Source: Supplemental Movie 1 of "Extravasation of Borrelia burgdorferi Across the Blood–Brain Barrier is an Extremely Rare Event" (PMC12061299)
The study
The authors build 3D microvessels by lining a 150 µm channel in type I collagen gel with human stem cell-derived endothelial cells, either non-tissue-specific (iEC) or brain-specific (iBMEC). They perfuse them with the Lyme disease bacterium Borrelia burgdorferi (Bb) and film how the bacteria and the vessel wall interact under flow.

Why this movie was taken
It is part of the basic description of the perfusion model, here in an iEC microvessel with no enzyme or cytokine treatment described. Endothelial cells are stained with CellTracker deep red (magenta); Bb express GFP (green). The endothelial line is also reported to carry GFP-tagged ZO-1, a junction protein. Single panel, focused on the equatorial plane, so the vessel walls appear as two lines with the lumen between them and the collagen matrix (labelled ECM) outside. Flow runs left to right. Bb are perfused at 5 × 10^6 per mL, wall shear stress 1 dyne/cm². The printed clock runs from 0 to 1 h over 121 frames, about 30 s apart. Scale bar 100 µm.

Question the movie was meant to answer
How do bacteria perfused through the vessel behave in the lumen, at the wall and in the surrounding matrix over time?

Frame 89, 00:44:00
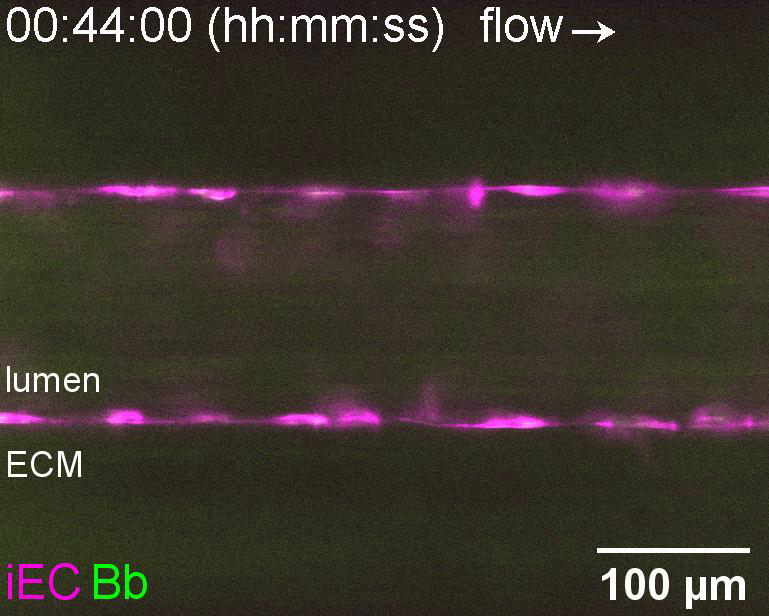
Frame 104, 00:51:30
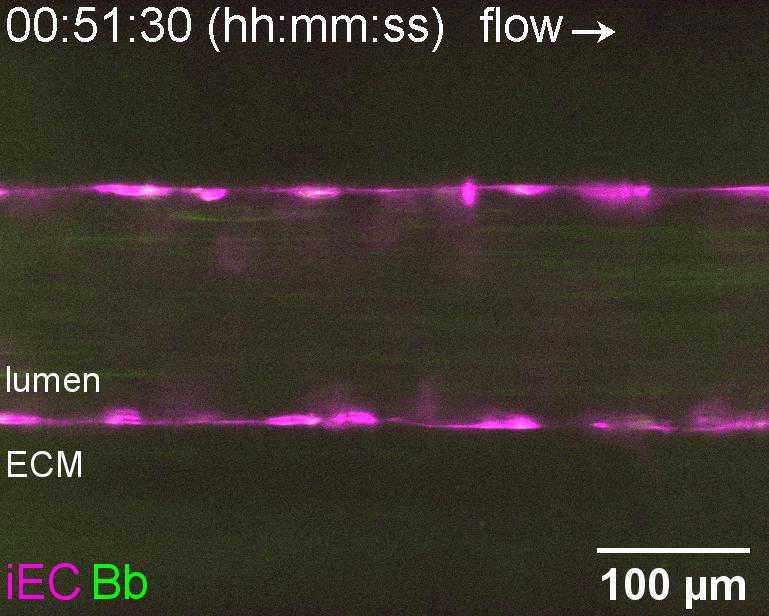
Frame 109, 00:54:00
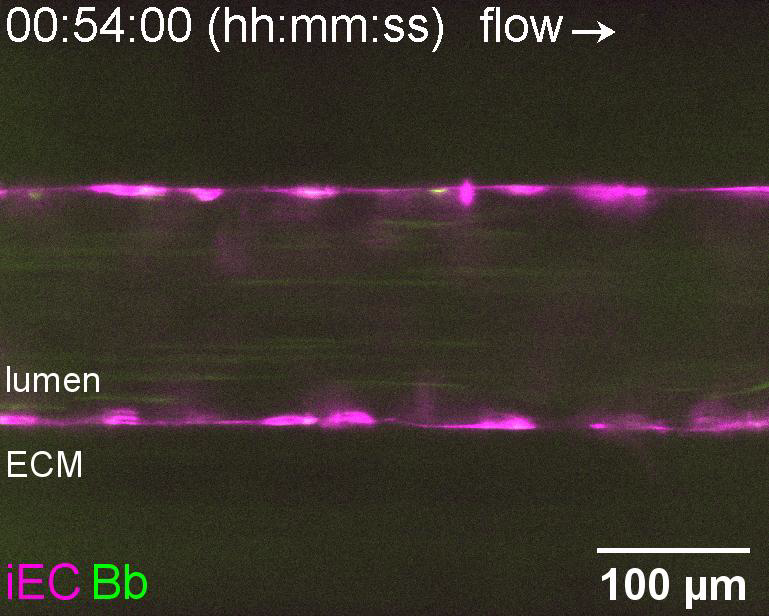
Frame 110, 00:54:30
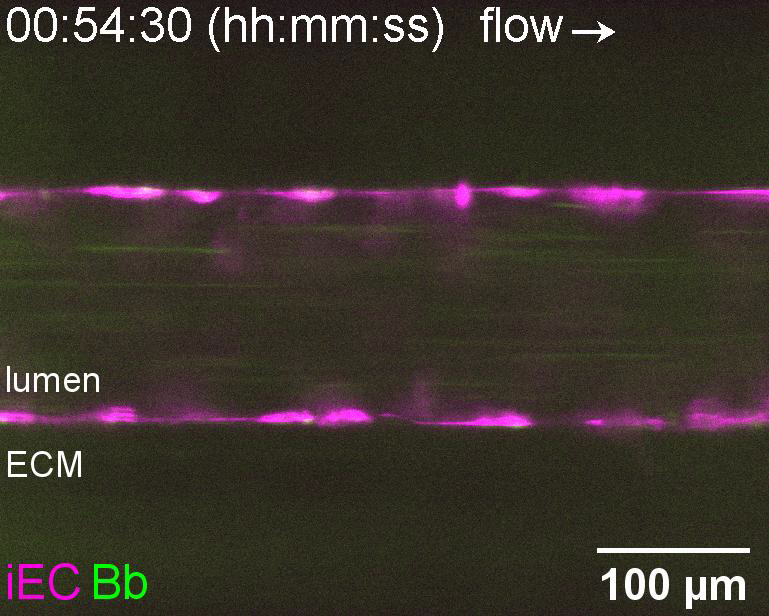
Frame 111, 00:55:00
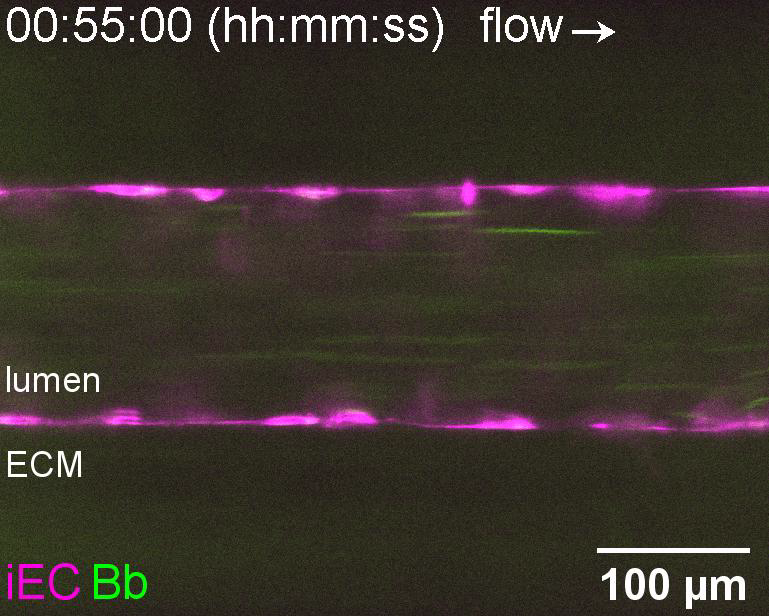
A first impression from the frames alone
Endothelial cell shortens and a weakly stained stretch opens where bacteria had already gathered. Seen: the long, shallow cell condenses into a shorter, thicker mound and its downstream end draws back. The weak CellTracker stretch grows from about 10 µm near 44:00 to about 30 µm at the end, after GFP spots recurred at this tip from 31:30. A GFP segment lies inside the stretch at 49:30. Inference: bacteria may trigger local contraction or junction loosening, or may collect at a border already failing. The order here favours contact before the main widening, but this is one cell and thin cytoplasm looks like a gap.

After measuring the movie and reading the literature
Vessel-wall cells begin parting before bacteria are seen
At the one border examined, a vessel-lining cell separates from its neighbour, but about half of the separation came before any unmistakable bacterium was seen there and it slowed afterwards, so a bacterial trigger is not supported.

First, what could not be tested. No bacteria-free iEC film, leak tracer or membrane dye is available, so cause cannot be shown. Everything about the border rests on one event.

The first reader saw a long endothelial cell draw back from its downstream neighbour, leaving a dark stretch where bacteria had been, and suggested contact might loosen the border. The dark stretch is real: it reaches about 31 µm, and a GFP segment extends into it at 49:30. Judged by that deep darkness, opening does follow the first visible bacteria.

Following the facing cell ends tells a different story. They part from about 23:00 and are 21 µm apart at 31:00, half a minute before the first unmistakable bacterium at 31:30. About half of the final separation therefore precedes contact, and the rate then falls from 1.9 to 1.0 and 0.5 µm/min. Five thresholds agree on 18-23 µm by that time. The border was already thinning earlier. Much of the early separation is the neighbour's end moving downstream, and because that cell was blurred, some may be refocusing. The elongated cell itself mostly translates upstream, shortening by about 10 µm with little change in mean height.

Ordinary motility is the better-supported reading. In this vessel 16 of 19 tracked edges moved upstream, and block tracking gives 0.17-0.32 µm/min; the single iBMEC vessel hardly moves. Two of nine borders widened with no detected contact beforehand. One other, at x 682, widened after contacts, which counts the other way. A faint wall line persists in the stretch, so a hole is not shown.

One loose end matters. Between frames 46 and 47 this border changed abruptly while green in the elongated cell doubled and then faded slowly. Intrinsic signal brought into focus is my preferred reading, because green of the same outline was already present. A masked bacterium cannot be excluded, as red is saturated, and 30 s sampling misses brief contacts.

I did not find this event in the parts of the paper I read; Fig. 5 was not opened. The authors report a 9.8-fold rise in large-dextran permeability of iEC vessels at three hours, without focal leaks, and argue against junction disruption by extravasating bacteria. Spontaneous endothelial gaps are published (PMC6497229), as is a soluble Borrelia effect on venules (PMC2605548).

Verdict: a real border opening, probably ordinary. Contact-triggered contraction is not supported; bacteria visiting a border already parting fits, on one case.

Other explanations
A. Visible contacts (f64 on) triggered retraction: about 6%. For: repeated spots; deep darkening follows them; bottom x 682 widened after contacts. Against: separation began earlier and slowed; tip speed did not rise above its pre-contact value.

B. An earlier contact at f47, hidden in the saturated cell, triggered release: about 8%. For: abrupt local step, doubled green, shape about 15 µm long. Against: same outline as green already there at f40-46, moves with the cell, fades slowly; a top-wall cell has comparable intrinsic green; thinning had begun.

C. Bacteria prefer a border already failing: compatible with the main reading, about 15% as a real preference. One border allows no statistic; many contacts occurred elsewhere.

D. Focus or tilt, no real separation: about 8%. For: the neighbour settles into focus while the stretch opens; thin cytoplasm looks like a gap. Against: sustained movement of the tip itself by about 27 µm.

E. Diffuse effect of bacteria or medium on the endothelium, no contact needed: about 8%, untestable here. For: the paper's raised iEC permeability at 3 h and PMC2605548.

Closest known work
Nearest opened: PMC6497229 (selected passages). HUVEC monolayers open and close gaps of 3 µm or more spontaneously, preferentially at vertices. Same: opening without an intruder. Differs: no flow, no bacteria, VE-cadherin marker, gaps that close. What is left as new: only one example, in an iEC microvessel under flow, with bacteria visiting late.

PMC12061299 (source, opened in part): global iEC leak at 3 h without focal leaks; local retraction not found.

PMC2605548 (opened, selected passages): cell-free spent medium of virulent Bb raises venule permeability about 5.6-fold within 2-5 min; gap formation only suggested. Differs: soluble, transient, no imaged gap.

PMC11792520 (opened, selected passages): Bb crosses cultured microvascular monolayers mainly away from junctions; static 20 h assay.

Abstracts only, not opened: PMC4798962 and PMC13731646 (endothelial migration against flow); PMC5543552 (stem-cell brain endothelium under shear).

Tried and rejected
Stage drift: rejected, about 0.2 px. Whole-field focus jump at f47: rejected; whole-field jumps are at f3-11 and f110-111. Bleed-through as the full cause of the f47 green step: unsettled, red is saturated in 9-28% of cell pixels and flank fits are noisy. Cell length before f48: rejected, merges the neighbour. Automatic contact flags: noisy, intrinsic green gives false flags (f2-5, 42, 47-53 at this border), so order rests on visually distinct spots. Of the 9 borders in a check, several threshold-110 widths merge or lose stretches, so only clear cases are cited; the other borders narrowed, merged or were ambiguous. The first block-drift attempt failed and was redone with a synthetic check.

